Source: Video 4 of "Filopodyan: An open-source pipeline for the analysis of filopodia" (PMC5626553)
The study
The authors wrote Filopodyan, a Fiji and R program that outlines filopodia (thin finger-like protrusions) in time-lapse images, follows each one over time and measures its shape, movement and fluorescence. They developed it on Xenopus retinal growth cones and tried it on other cell types.

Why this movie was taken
It is the test on dendrites of human cortical neurons made from induced pluripotent stem cells (line NDC1.2) and grown in culture, with no treatment. The neurons express cytoplasmic mNeonGreen from the human synapsin 1 promoter, so the signal fills the cell. It is shown in false colour, apparently dark blue for dim to white for bright. Thin outlines and cyan numbers are the software's overlay: detected protrusions and their track identities. Single panel; two-photon stacks shown as projections, one every 2 min for 30 min (printed clock, min:s). A scale bar is drawn; its length is not stated for the movie (5 µm in the matching figure).

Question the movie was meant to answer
Can the software outline and follow protrusions along a dendrite, and how do these protrusions behave over 30 min?

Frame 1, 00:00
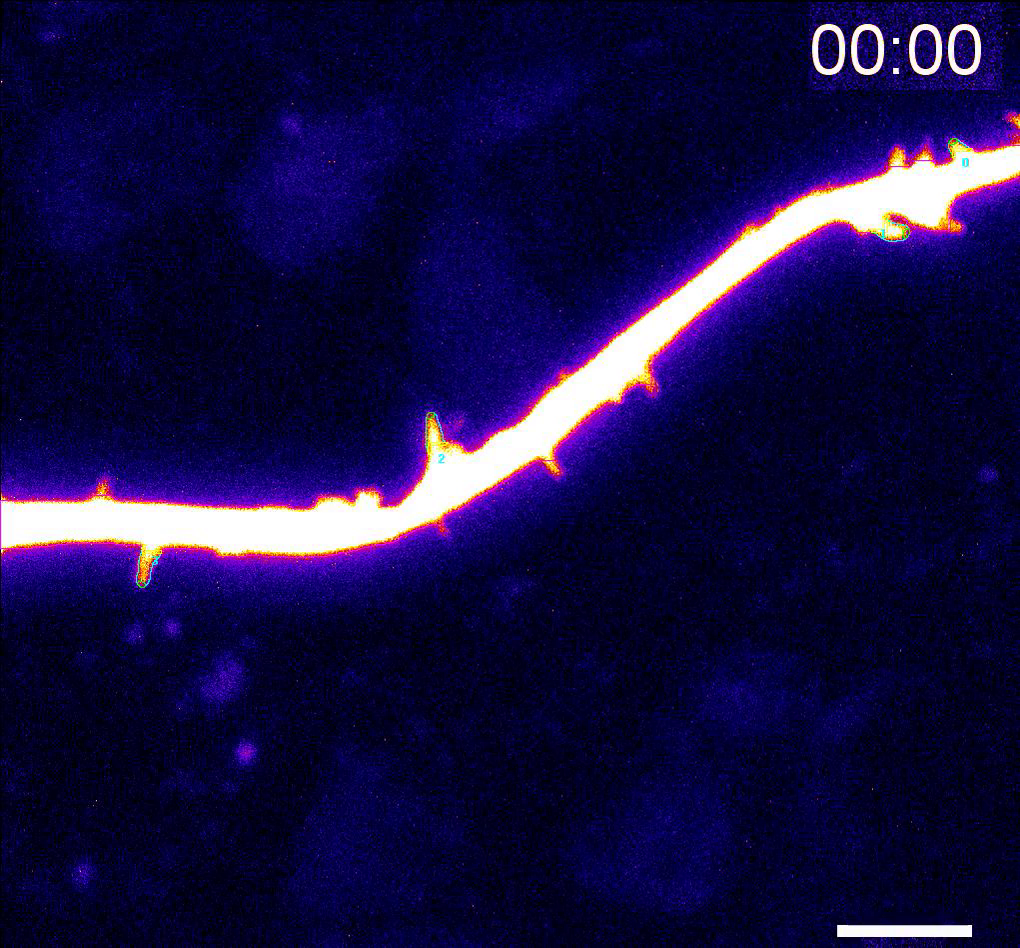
This is a stretch of dendrite from a human cortical neuron, a microtubule-filled shaft that sends out small protrusions from its sides. In other neurons, dendritic filopodia are built by actin polymerising beneath the membrane. They lengthen when assembly outpaces disassembly and retrograde flow, and shrink when the balance reverses. Extending and retracting over minutes lets them sample the surroundings for axons, and a few become stabilised as spines or synaptic contacts. Cytoplasmic mNeonGreen reports how much cytoplasm lies at each point, not actin itself, so the thick shaft saturates while the thin protrusions stay dimmer. The movie asks which protrusions grow, shrink or persist over 30 min without any stimulus.

At the start the dendrite is smooth and unbranched here, with roughly a dozen short protrusions on both sides. They range from low stubs to slender fingers, and several crowd along one swollen, irregular stretch. Track 2 is the most prominent, a thin finger rising from a broad, cytoplasm-filled triangular base, probably an established site of outgrowth. No protrusion shows a clear bulbous spine head, which fits an immature neuron. The software outlines only some of them, and a single frame cannot tell which are moving.

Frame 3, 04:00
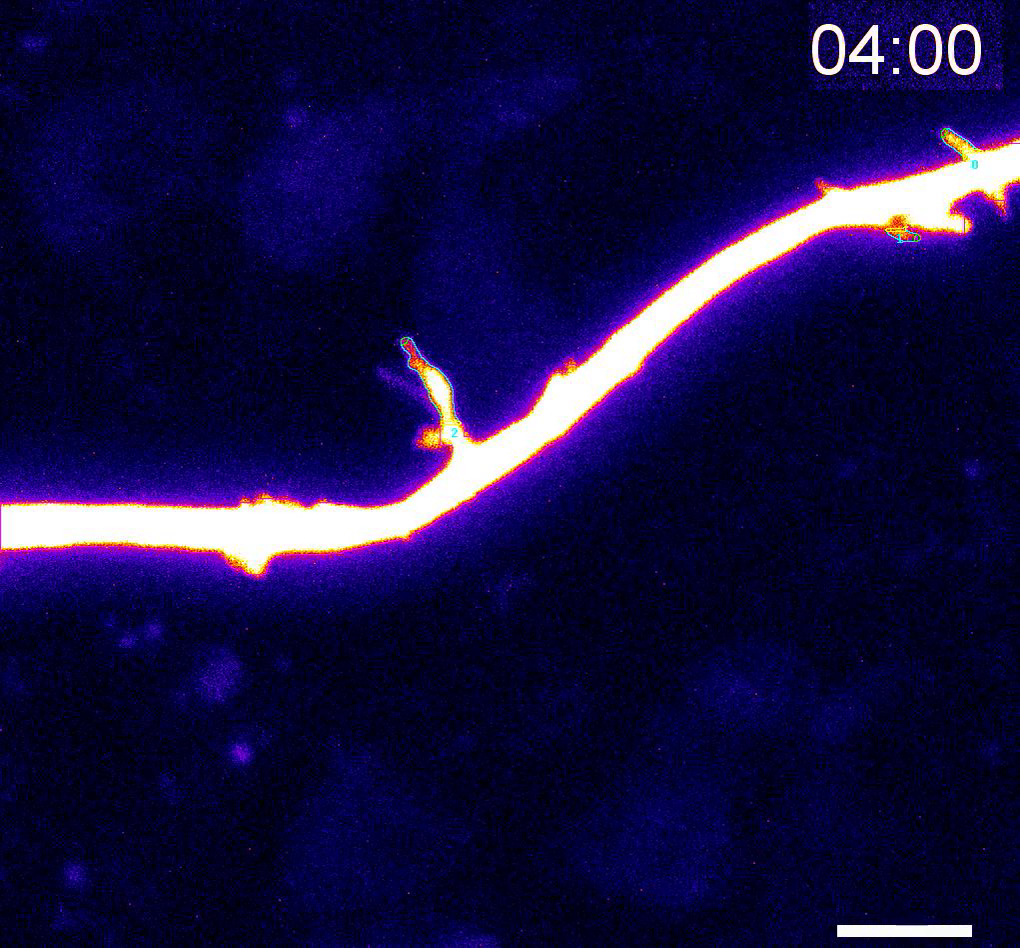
The dendrite is remodelling its protrusions within minutes while its shaft holds its course, so this is local activity at the membrane. Track 2 is the clear winner: it lengthens in both two-minute steps at a broadly similar pace, from about 0.4 to more than 0.9 scale-bar lengths (a gain of some 2.5 µm if the bar is 5 µm). That is a plausible pace for actin assembly outrunning retrograde flow. Its broad base has narrowed into a stalk, while mNeonGreen now fills the swollen middle and leaves only the tip thin, so cytoplasm has followed the advance. A stub and a faint side process lie beside it, perhaps the start of branching.

Elsewhere turnover dominates. The long finger on the opposite side, near one end, is gone by 02:00, probably retracted, since stack projections make loss of focus less likely. Track 0 shortens almost to the shaft, then regrows longer by 04:00, and a new triangular bulge appears on the shaft. Neighbours behave independently, suggesting local rather than cell-wide control.

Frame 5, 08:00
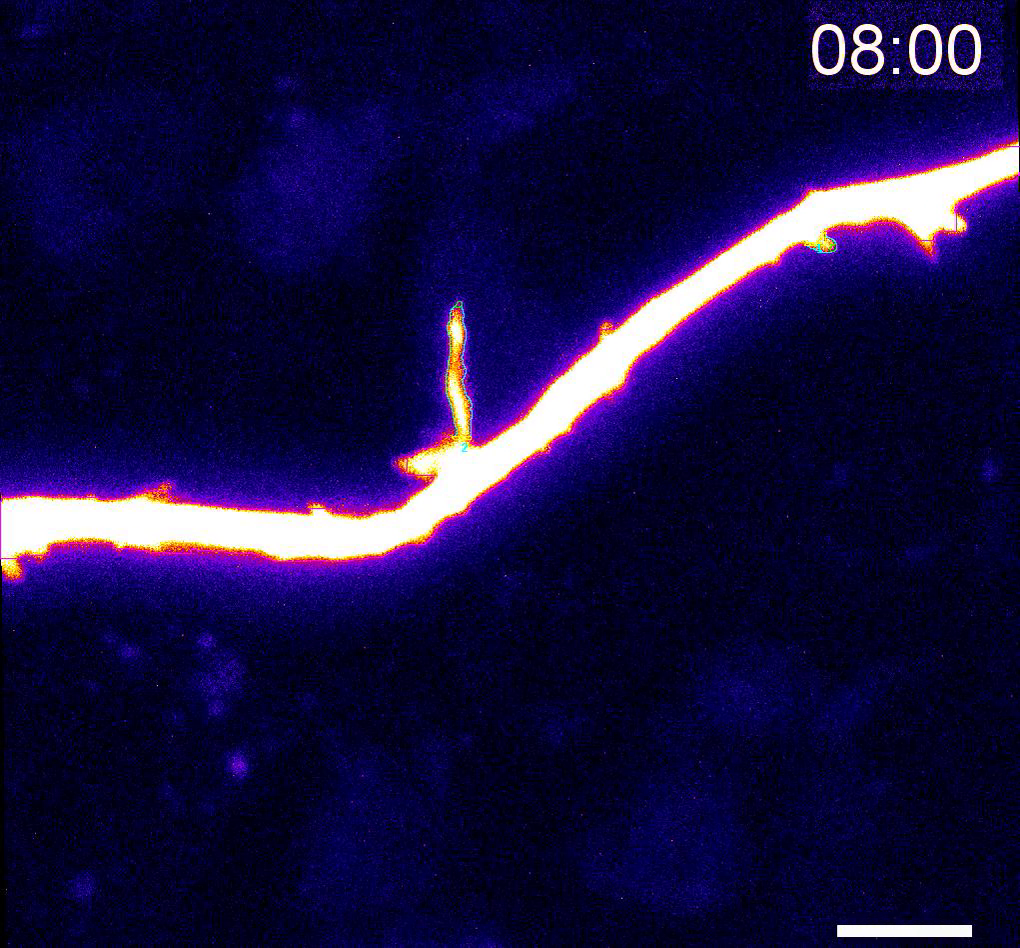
The dendrite is still sorting its protrusions, and track 2 now shows that even the winner gives ground before advancing again. By 06:00 it has lost about 0.2 scale-bar lengths, its tip bends over, and the shaft of the finger sprouts several short side spikes. By 08:00 it has straightened and swung upright, lost those spikes, and regained about 0.25 scale-bar lengths (some 1.2 µm if the bar is 5 µm), which brings it to about one scale bar, little longer than at 04:00. Probably actin assembly was briefly spread over several competing sites, then refocused at one tip. mNeonGreen lies in uneven patches almost to that tip, so cytoplasm continues to fill the extension.

The early hint of branching is only partly supported: the faint side process has gone, but a broad, cytoplasm-filled wedge now stands at the base, perhaps from the earlier stub.

Elsewhere, track 0 has withdrawn by 06:00. A finger that appears near the upper bend at 06:00 shrinks to a stub two minutes later, and the triangular bulge shrinks, then disappears into the shaft. Most attempts are therefore short-lived.

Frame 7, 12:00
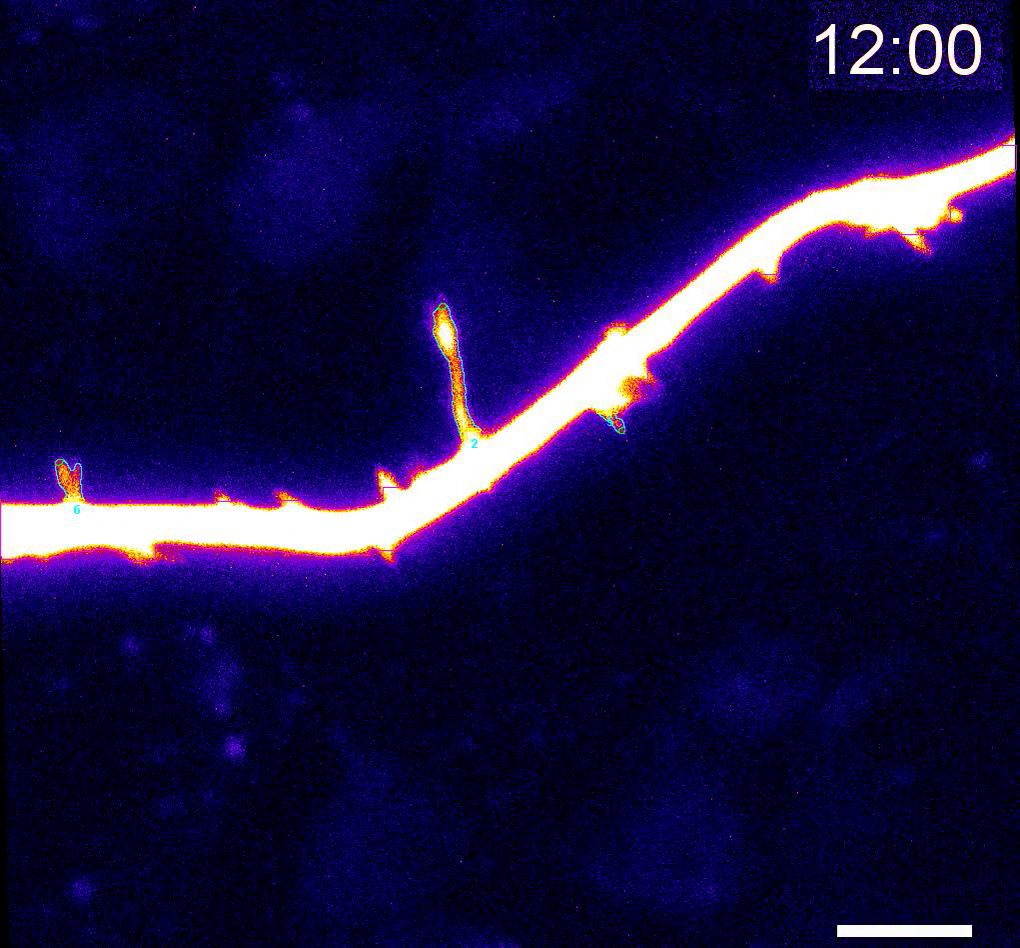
The dendrite now holds its longest protrusion while starting new ones elsewhere. Track 2 has stopped gaining length: it stays about one scale bar long and only leans over, so assembly at its tip probably just balances disassembly and retrograde flow. Inside it, cytoplasm is redistributing below a patch that stays put. By 10:00 mNeonGreen fills the lower half, and a side spike appears; by 12:00 the spike is gone and the lower stalk has emptied and thinned. The patch just behind the tip remains about 0.8 scale bars from the shaft, where it already lay at 08:00. It resembles a spine head, but cytoplasm alone cannot show whether a contact or organelle holds it there.

The wedge at track 2's base withdrew within two minutes, so the earlier branching idea is not supported. New outgrowth begins at separate sites. Track 6 emerges as a single finger by 10:00 and is two-pronged by 12:00. On the opposite side of the mid-shaft, a spiky cluster including track 5 appears by 10:00, then broadens into a lobe with a fine finger. It is probably a local actin-rich patch, which in other neurons usually precedes a dendritic filopodium (PMC4381785). The stub at the upper bend has retracted.

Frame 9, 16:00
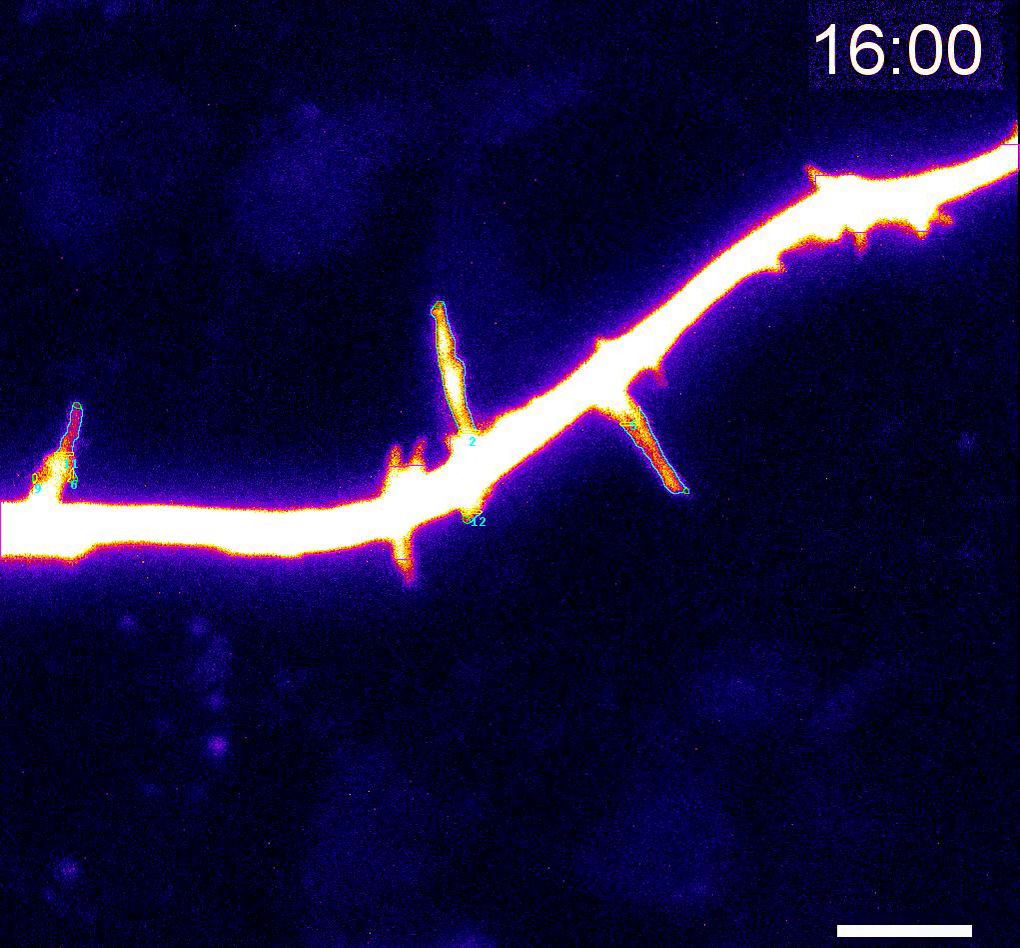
The dendrite now shifts its strongest outgrowth to newer sites, while track 2 makes one more bout that it cannot keep. Track 2 lengthens by about 0.3 scale bars by 14:00, then loses it all by 16:00, so assembly at its tip briefly won before disassembly and retrograde flow probably took over. Its swelling stays roughly in place as the tip grows past it, sprouts a side spike, and then spreads toward the base. That argues against a spine head at the tip and for cytoplasm moving along a filopodium.

On the opposite side of the mid-shaft, the spiky lobe resolves into one finger, track 5, reaching about 0.7 scale bars by 16:00, much of it in the first two minutes. The shaft bulges to about twice its usual width at its base at 14:00, so cytoplasm collects at the outgrowth site. Probably actin assembly became focused at one tip; dendritic filopodia in other neurons hold branched, mixed-polarity actin rather than a tight bundle (PMC9998662).

Near track 6, a neighbouring finger (track 9) rises at 14:00 while only a stub remains close by. By 16:00 one thick, cytoplasm-filled trunk carries a thin finger and short side spikes, possibly two protrusions merged rather than a branch. A finger at the upper bend comes and goes within four minutes, while new spikes appear on both sides near track 2.

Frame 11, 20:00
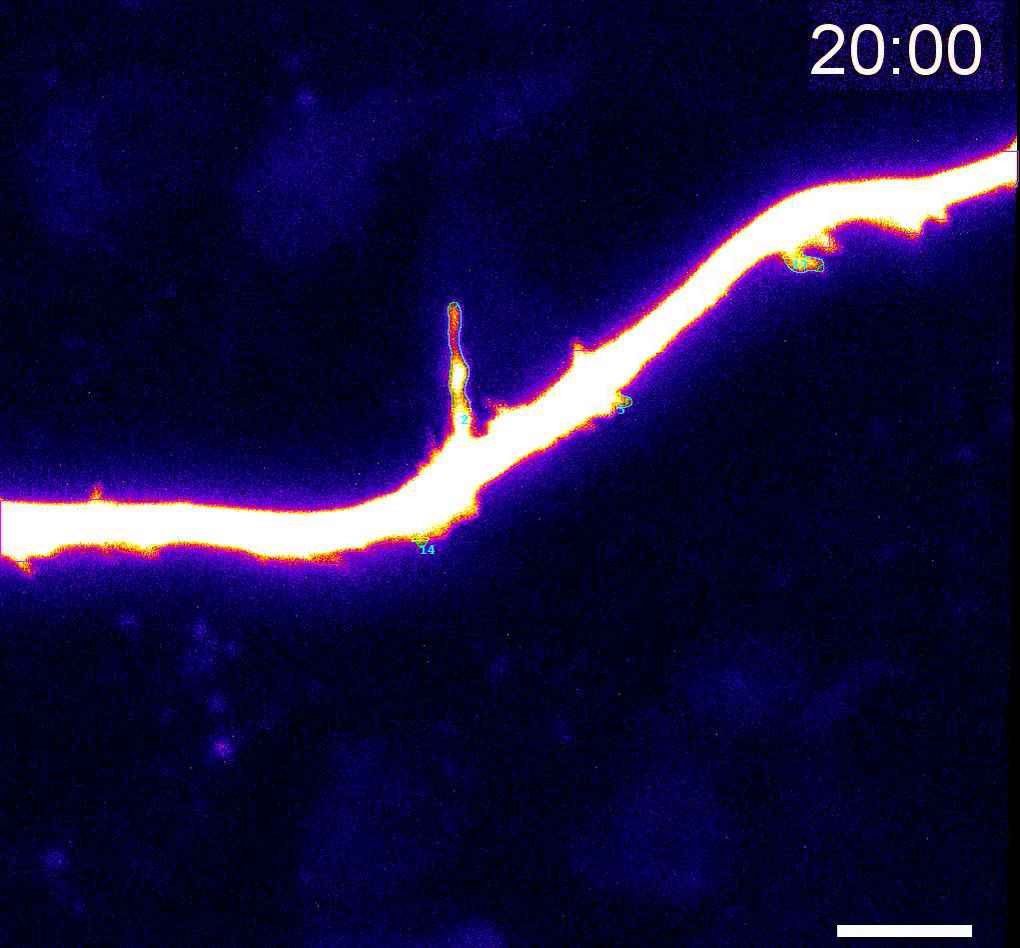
The dendrite is now pulling in most of its larger protrusions, so the shift to newer sites does not last. Track 5 loses roughly half its length by 18:00, leaving a thin, beaded finger, and is only a stub by 20:00. The beading suggests that cytoplasm drains unevenly as the finger collapses, probably because disassembly and retrograde flow overtake actin assembly. The thick trunk near track 6 shrinks to a slender spike on a low mound by 18:00, so being filled with cytoplasm did not stabilise it. By 20:00 only a tiny spike stands there, about 0.2 scale bars along the shaft, which may be its remnant or a new start.

Track 2 persists at about one scale bar. Its tip bends at 18:00 and straightens by 20:00, while mNeonGreen first fills most of the stalk, then gathers in a mid-stalk swelling beyond a broadened base. That shift again argues against a fixed spine head.

New attempts continue: track 12 extends, then withdraws, and a short, sideways-pointing finger appears near the upper bend by 20:00.

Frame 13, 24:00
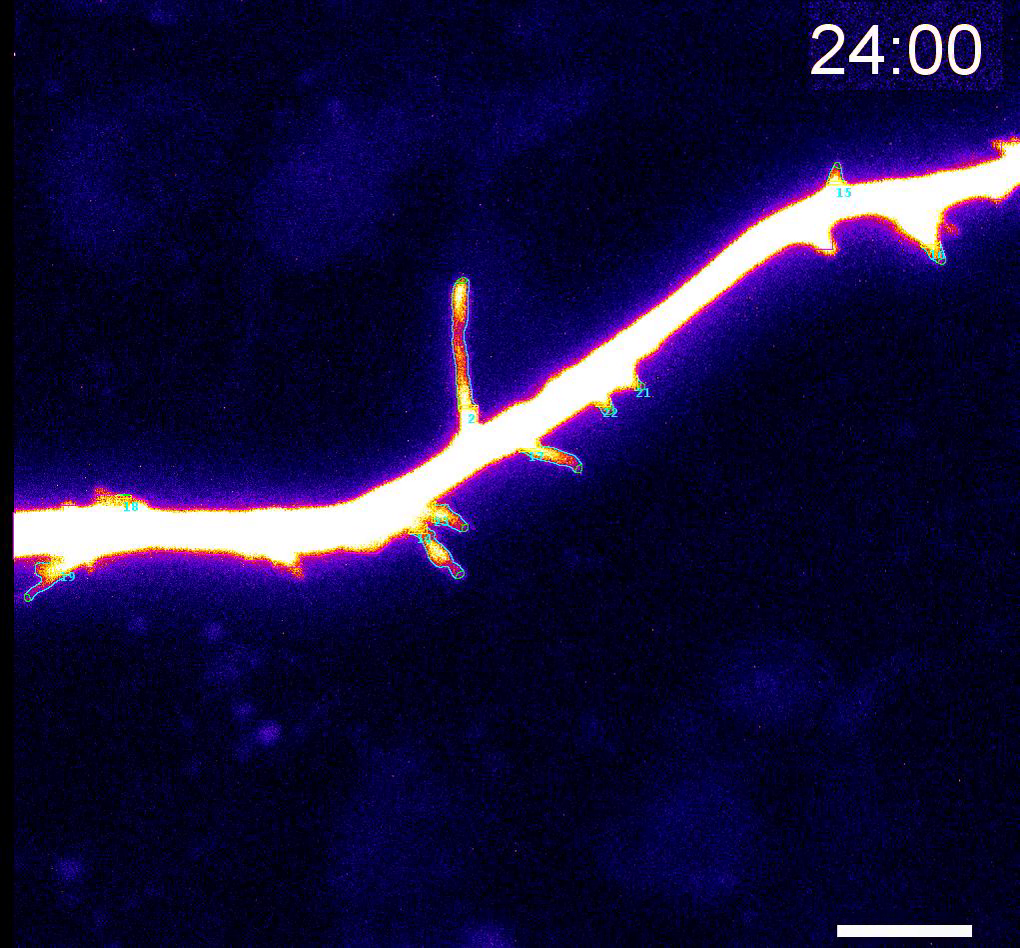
The dendrite answers its last round of retraction with a fresh burst of outgrowth, mostly on the side opposite track 2. By 22:00 tracks 16, 18 and 20 are short fingers, track 18 rising close to where a tiny spike stood at 20:00. An arch stands at track 19, probably two protrusions touching or overlapping in projection.

Most of these starts fail to gain ground: by 24:00 track 18 has collapsed to a low bump, track 20 is gone, track 16 is shorter on a broader wedge, and the arch has opened into one finger. Track 17 instead grows from a stub into a finger. The track 14 site goes from a short side process with a two-cornered end to two diverging fingers, probably because actin assembly continued at two separate points.

Track 2 lengthens slightly by 22:00, then holds. Its mid-stalk swelling has mostly dispersed and its base narrowed, before mNeonGreen gathers near the tip at 24:00 and refills the base, supporting mobile cytoplasm over a fixed spine head. Nearby stubs on its side vanish together, so a slight roll of the dendrite may exaggerate the asymmetry.

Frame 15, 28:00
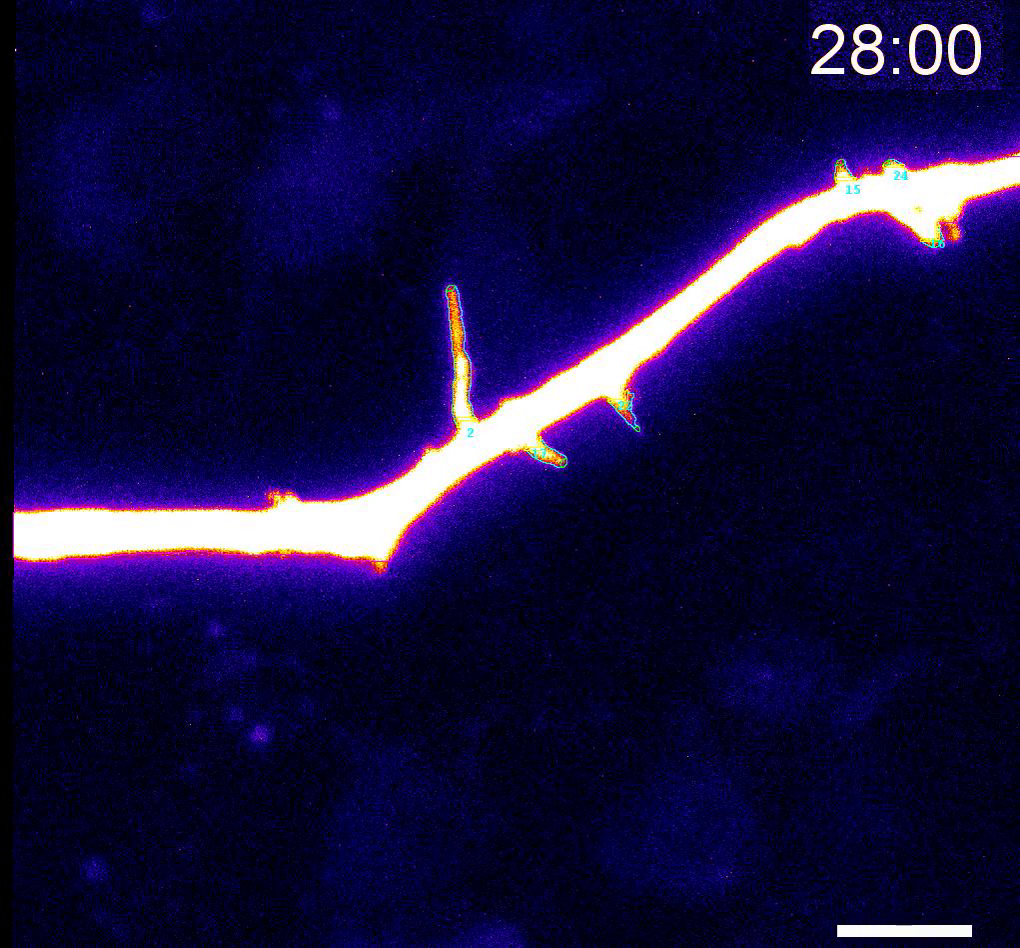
The dendrite gives up most of the last burst of outgrowth. Both diverging fingers at the track 14 site are gone by 26:00, so splitting into two tips did not stabilise that branch-like site. A triangular, cytoplasm-filled bulge forms nearby at the bend by 28:00, perhaps a new local actin patch. At the track 19 site only a wedge remains in view at 26:00, its tip running out of the recorded field, so its length is unknown; by 28:00 that visible stretch of shaft is smooth.

Track 17 collapses to a stub, then regrows to a shorter finger, so withdrawal need not end activity at a site. Meanwhile, track 21 lengthens and a ragged, multi-pronged lobe forms at track 22, but only one finger remains there by 28:00; which site it came from is unclear. Opposite changes on the same side at 26:00 make a shaft roll unlikely as the main cause.

Track 2 keeps roughly its length, so tip assembly and loss probably remain near balance. mNeonGreen leaves its tip and fills the lower half by 28:00, again showing mobile cytoplasm.

